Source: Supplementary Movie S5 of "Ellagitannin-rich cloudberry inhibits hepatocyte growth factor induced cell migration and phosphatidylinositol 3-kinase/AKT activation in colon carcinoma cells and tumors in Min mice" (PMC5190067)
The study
The authors use two human colon adenocarcinoma cell lines, HT29 (APC-mutated) and HCA7 (APC wild type), to test how hepatocyte growth factor (HGF), which acts through the Met receptor, and a cloudberry extract affect cell movement, in scattering and scratch wound assays.

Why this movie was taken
It is the HGF-only condition for HT29 cells, to be compared with HGF plus extract. Cells were grown to confluence on fibronectin-coated plastic, scratched with a 10 µL pipette tip, rinsed and given 40 ng/mL HGF. Single panel, phase contrast, 20X objective, no fluorescent marker. The scratch is the cell-free band running across the frame. Images were taken every 5 min for about 16 h (190 frames). No clock or scale bar is visible.

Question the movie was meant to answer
How do the cells and the wound area behave over time after scratching in the presence of HGF?

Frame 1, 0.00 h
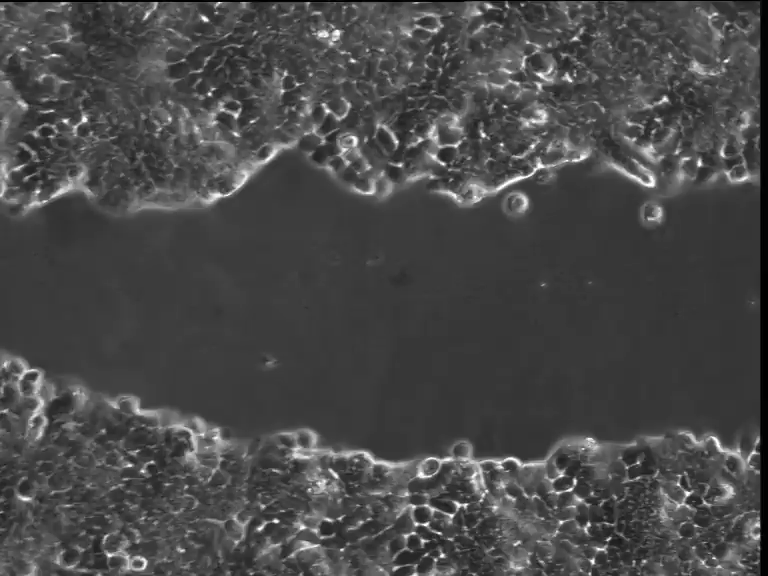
Two facing sheets of colon adenocarcinoma cells, by the background HT29, have just lost the neighbours that lay between them. These epithelial cells normally hold together through E-cadherin junctions and grip the fibronectin below through integrins. A free edge gives border cells room to extend Rac- and Arp2/3-driven lamellipodia, while junctions pass their pull to the cells behind. HGF should strengthen this: in other epithelia, Met signals through Gab1, PI3K and ERK to promote protrusion, loosen junctions and cause scattering. HT29 cells also carry truncated APC, which can disturb β-catenin control and microtubule-guided polarity. The movie therefore asks whether HGF makes these cells close the gap, and whether they do so as a sheet or as individuals.

For now the margins look passive. Both sheets are densely packed, and their borders are jagged where the tip tore cells away, with bright phase edges that suggest thick, rounded or retracted margins. I see no broad, thin lamellipodia reaching into the gap. Two round, haloed cells lie just off one margin, probably dislodged and poorly attached; whether they are alive is unclear. The floor between the sheets is almost bare, so any later cover must come from cells moving, spreading or dividing.

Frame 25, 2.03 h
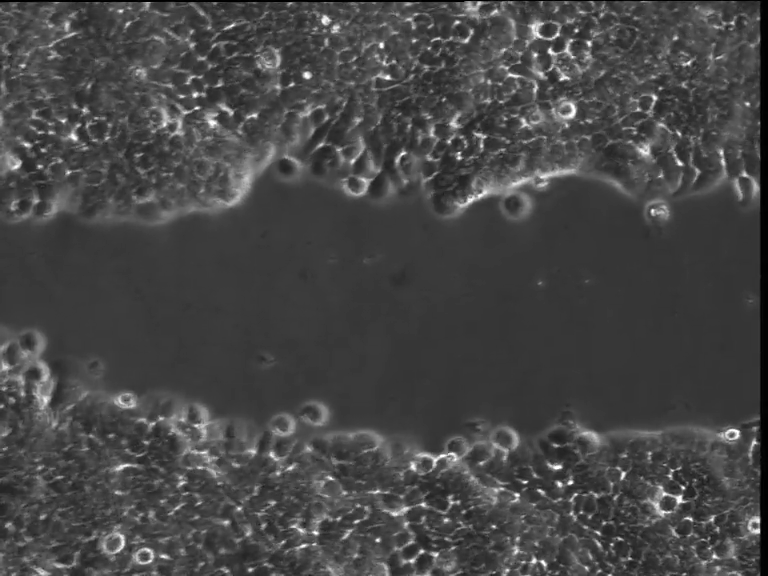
Both sheets have begun to re-spread over the fibronectin, but slowly: over two hours most of the border gains about a cell diameter or less, and the gap stays wide open. The thick, bright rim has softened along much of the lower margin and part of the upper, as retracted border cells flatten and regain adhesion. Around the deep notch in the upper sheet, cells lengthen toward the gap and the notch becomes shallower, which suggests that followers are being pulled or are crawling forward while still joined. Actin-driven protrusion beneath the edge is the likely engine, though I cannot separate HGF/Met signalling from release of confinement without an untreated control.

Advance is uneven: one bright stretch of the upper border barely moves. Several rounded cells protrude from the lower margin, perhaps loosely attached, dividing or starting to detach, but none crosses the gap, so this is not yet scattering. The two isolated round cells stay almost in place without spreading; one has turned bright and granular, and is probably dying.

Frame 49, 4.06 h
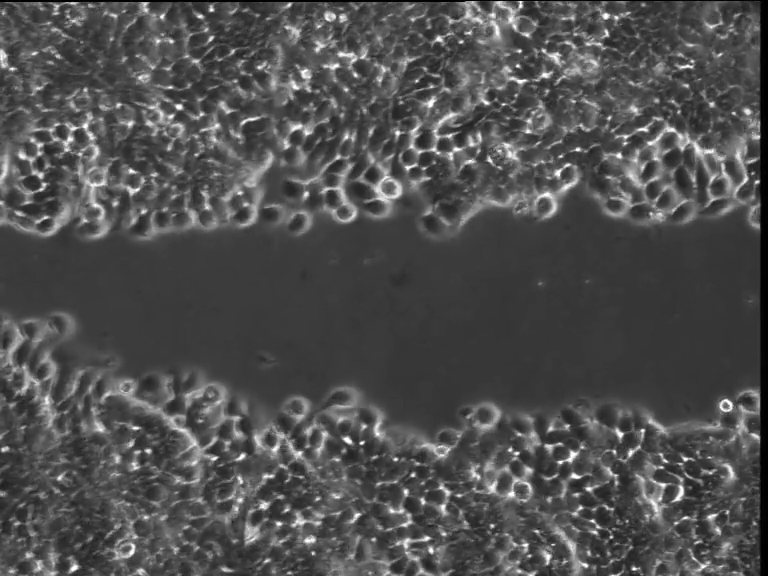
Both fronts now advance more actively, and border cells loosen from one another without leaving the sheet. Cells fill much of the upper notch and the gap narrows visibly, though it stays open throughout. From about 3 h, cells in patches several rows deep along the upper margin, and more widely in the lower sheet, become separately outlined, with bright spaces between dark bodies. This suggests that crowding is easing backward from the free edge and that cell contacts are weakening. HGF/Met could promote this by lowering E-cadherin adhesion, but decompression alone might look similar.

The cells move as a loose, knobbly front without broad lamellipodia, and none migrates alone across the gap. The compact bright stretch of the upper border still lags. In the lower sheet, a bright seam now lies behind newly advanced cells, probably the old thick rim they crawled past.

One isolated round cell was viable after all: it briefly flattened near 3 h and joined the upper margin. The granular one is being overtaken by the front.

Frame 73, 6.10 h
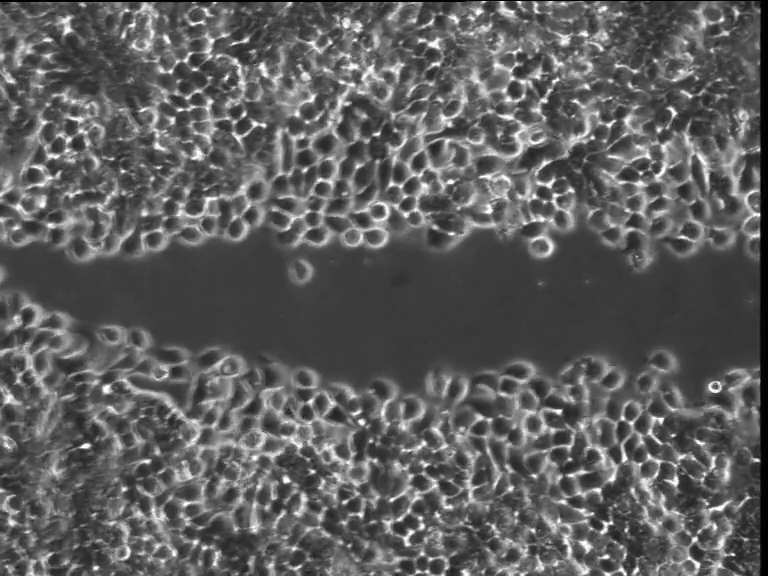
Both sheets now close the gap faster, and single cells break contact with them for the first time. The lower front gains roughly two cell diameters and the upper about one, cutting the central gap by about a third. Separately outlined cells now extend many rows back, so loosening has spread with the advance. This fits followers moving into space freed ahead, with weaker cohesion, though HGF and relief of crowding remain inseparable here.

One upper border cell separates by about 5 h and moves some two diameters from its starting place, outpacing its sheet. A lower cell also separates, but moves sideways along the margin and the front catches it. Detachment is therefore partial and sometimes reversible: mostly loose collective migration, with only a hint of scattering. The detached cells stay compact; thin protrusions could be hidden by their halos.

The lagging upper stretch has now broken into separate cells and advances too, so its delay was temporary, perhaps set by tighter packing or slow recovery from scratching.

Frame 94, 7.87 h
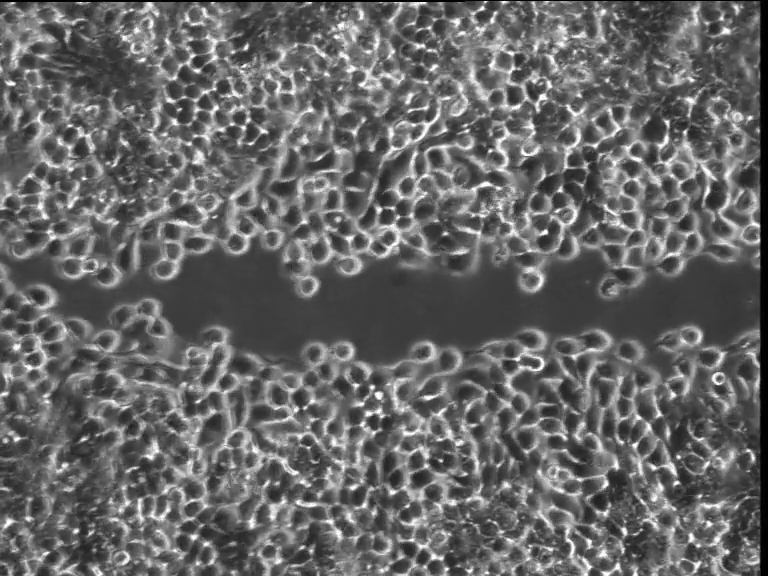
Both sheets keep closing the wound at a similar pace, still as loose collectives. The central gap loses more than two-fifths of its remaining width, and at the narrow end the margins are only about one cell diameter apart. The escaped upper cell advances less than a diameter before the front reaches it again, while another rounded cell leads by over a diameter but keeps contact with its follower. HGF therefore has not produced sustained scattering so far.

Cell shapes are changing. A few upper border cells flatten into broad, thin fronts, a first sign of lamellipodia, and some lower border cells draw out thin processes along the margin, perhaps retraction tails or stretched contacts. Behind the upper edge, cells elongate into oblique streams, suggesting that traction or freed space now reaches several rows back. Met-driven protrusion is plausible but untested here.

One cell near the lower border rounds up at about 6.3 h and is two-lobed by 6.6 h, so it is probably dividing, though blebbing is possible; the lobes stay joined and bright. The granular cell rides forward at the tip of the upper front, attached to a dark, living-looking border cell.

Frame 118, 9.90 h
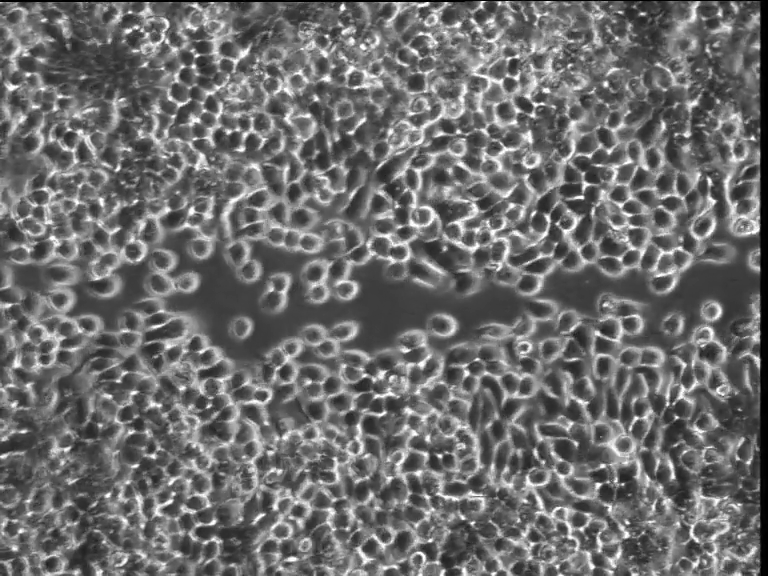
The cells now break away more often and stay apart longer while the remaining open area halves. One lower border cell leaves by about 8.5 h and is still separate 80 min later; others detach farther along that margin, and a loose cluster moves ahead of the upper sheet. The clearest escape is a dark border cell with the granular cell attached: the pair loses contact with the upper sheet near 8.9 h and by the end of this interval rests against the lower margin, its living partner flattened, with a thin process. The granular cell was therefore probably carried across. The cluster keeps a thin cellular link to its followers, so this is partial scattering at the edge of a collective front. HGF/Met could be weakening E-cadherin contacts, but tension at a loosely packed border could also do it. Most other escaped cells stay compact and advance little.

Opposing margins now meet at the narrow end and almost touch beyond the centre, leaving irregular pockets. Behind the lower edge, cells elongate toward the gap, consistent with traction reaching followers. Closure nevertheless runs at about half its earlier rate, although the central margins stay apart for most of this time.

The two lobes of the bright cell separate near 8.7 h: one flattens into the sheet while the other stays a small bright ring. That fits a division in which one daughter fails to re-spread and may be dying.

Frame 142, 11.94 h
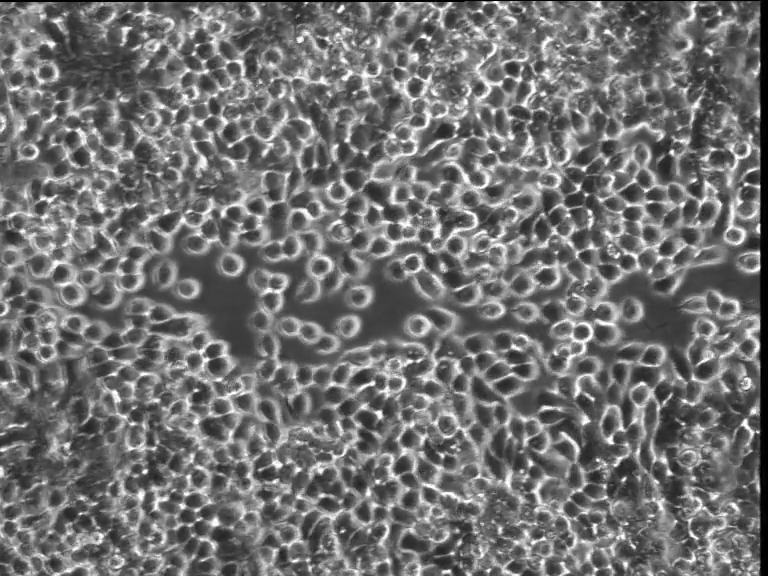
The cells now bridge the wound at several points, and scattering becomes more obvious, while net closure falls to less than half its pace of the previous two hours. Past the centre, opposing margins meet and cut the continuous gap into separate pockets. In the largest pocket the main fronts barely move; instead, compact single cells and small groups enter it. The earlier upper cluster meets a lone cell from the lower sheet, forming a loose chain nearly from margin to margin. Escaped cells therefore often regain contact, perhaps through remaining E-cadherin, without rebuilding a tight sheet.

Behind the lower front, cells become more elongated and angular, and bare floor opens between them. Cells spreading into freed space would tend to stay packed, so these openings point to weaker cohesion or uneven pulling. HGF/Met could cause this, but the frames cannot show it.

A cell beside the new bridge rounds up by about 10.9 h and splits into two small bright halves near 11.5 h, a division at the wound margin; the cell next to it then rounds up in turn. The granular remnant, now caught between the sheets, shows no recovery.

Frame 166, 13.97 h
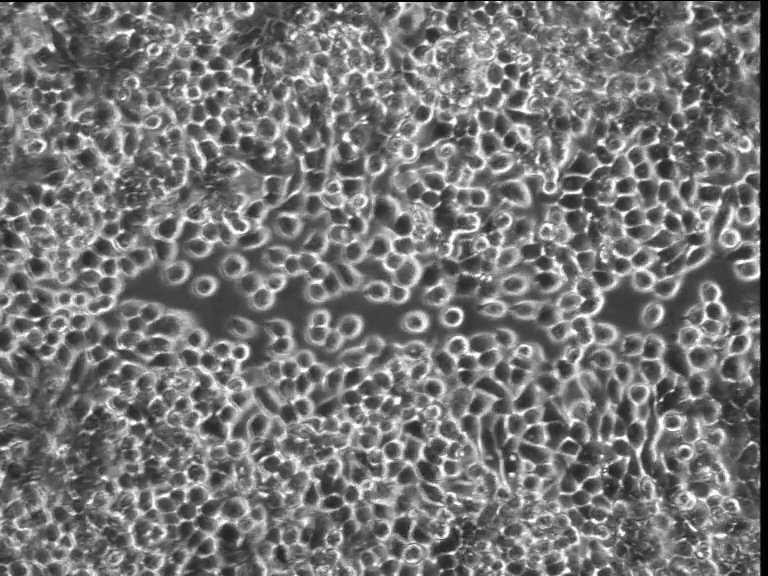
The cells keep narrowing the wound, by about a quarter of the bare area left, but the contacts they make across it prove temporary. The loose chain that nearly joined the margins breaks in the middle: its upper cells draw in with the upper front and its lower cells stay near the lower sheet, leaving one thin corridor where the large pocket was. Adhesion between meeting cells is therefore probably weak compared with the pull from each side. At the narrow end, which had nearly closed, the pocket reaches back by about three cell diameters between 12 and 13.3 h, as a spread border cell rounds up and its neighbours draw apart.

That rounding is mitotic. The cell splits near 13.1 h and its neighbour near 13.6 h, and the bright round cell on the wider bridge divides near 12.6 h, each into two similar halves. A dividing cell gives up its spread hold on the floor for a while, then returns two cells. Between the two bridging sites, an elongated cell touches its round neighbour, then rounds up by about 13 h and parts from it. Another leaves the wider bridge and enters the far pocket, still compact; that bridge holds.

Behind the lower front, cells refill the largest bare opening, so that loosening was partly reversible, favouring uneven pulling over lasting loss of cohesion there.

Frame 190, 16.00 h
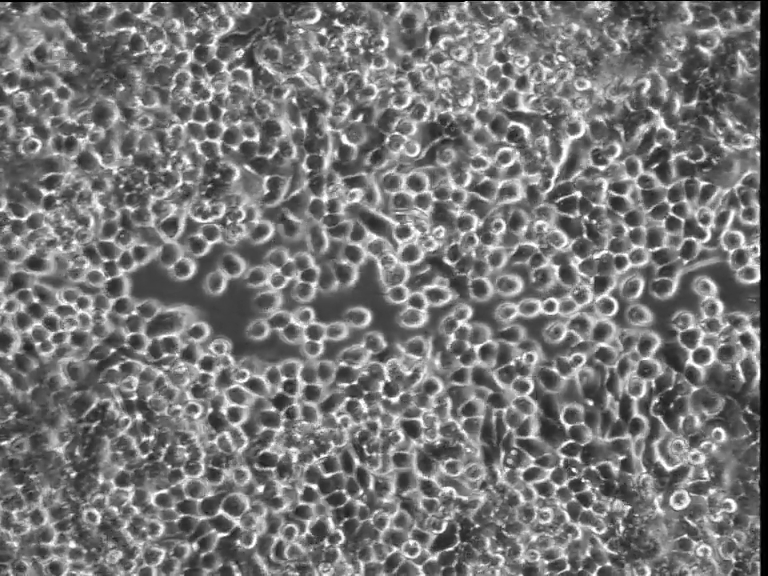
The cells bridge the wound's centre again, but they do not seal it by 16 h. The round cell that parted from its neighbour splits into two by about 14.5 h, so its earlier rounding was mitotic rather than detachment, and a cell on the lower border just beneath it divides about 15 min later. The new daughters link the lower border toward the upper one. Upper border cells move down and touch the other scout, which hardly moves, and a row of compact cells fills much of the corridor toward the established bridge. Beyond that bridge the far pocket also shrinks, so the bare area on this side roughly halves.

On the narrow-end side the sheets stop gaining. Scouts near the lower margin gather into a loose island, a bare strip opens behind them from about 15.3 h, and a cleft opens in the upper margin opposite, so this side ends with slightly more bare floor than two hours earlier. The island probably pulls free because its cells hold one another better than they hold the sheet, or because the sheet recoils.

Overall, these cells cover about 95% of the original bare area by loose collective advance with reversible scattering, and divisions at the margin add cells late on. HGF/Met may drive this, but only an untreated control could show it.

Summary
These epithelial colon cancer cells, HT29 by the background, close the wound mainly as two loosely joined sheets. A free edge lets border cells protrude and pull on fibronectin, while remaining junctions probably pass that pull to followers. At 0 h the borders are dense, jagged and passive; by 2 h they re-spread slowly. From about 3–4 h cells become separately outlined several rows back, as crowding eases or cohesion weakens. Advance is fastest between about 3.5 and 7.5 h, when the bare area falls from about four-fifths to under a third of its starting value, then slows steadily. Single cells detach from about 5 h, but most are soon caught by their front. Detachment is commoner by 10 h, when one cell has crossed between the sheets, and by 12 h opposing cells bridge the gap and split it into pockets. One bridge breaks by 14 h, the narrow end reopens a little, another bridge forms, and a scout island separates after 15 h. At least six cells at the margin divide between about 11.5 and 14.7 h. Small pockets, about 5% of the original bare area, remain at 16 h.

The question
With HGF present, the cells close most of the wound in 16 h but do not seal it. Bare area is about 74% of the start at 4.06 h, 26% at 7.87 h, 8% at 11.94 h and 5% at 16.00 h. The cells move as loose collectives with partial, often reversible scattering. The movie answers clearly how the cells and wound area behave in this field. It answers only partly what HGF does: without an untreated control, Met signalling cannot be separated from release of crowding. In the companion movie that file order marks as HGF plus extract, similar-looking cells still leave about 43% of their wound bare at 16 h. That fits slower closure with extract, but it is one field of each. Cell line and treatment also rest on the file order.

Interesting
Loosening spreads backward from the edge, cells becoming separately outlined many rows deep by about 6 h, and forward motion is strongest at the edge and fades with depth. This could be a wave of decompression or of Met/ERK signalling; tightly packed HT29 colonies have been suggested to limit access to Met (PMC4059965). I am fairly sure of the pattern, not its cause. An ERK reporter, E-cadherin imaging and a Met inhibitor, with and without HGF, would test it.

Closure begins to slow from about 7.5 h, while most of the gap is still three or more cell diameters wide, so meeting cells cannot be the whole reason. Later, contacts break, the narrow end reopens as a border cell rounds up to divide, and an island leaves a bare strip behind it. Easing of crowding, weak new junctions, recoil of the sheet or contact repulsion could contribute. I am confident of the slowing and the reversals, unsure of the mechanism. Live E-cadherin imaging with traction force microscopy, or blocking myosin or mitosis, could separate these.

Scouts stay compact and mostly lack visible broad lamellipodia, which might mean weak adhesion or contractile, bleb-based movement. I am only moderately sure, because phase halos can hide thin protrusions. Live actin imaging at the cell base, Arp2/3 or ROCK inhibition, and varied fibronectin density would test it.

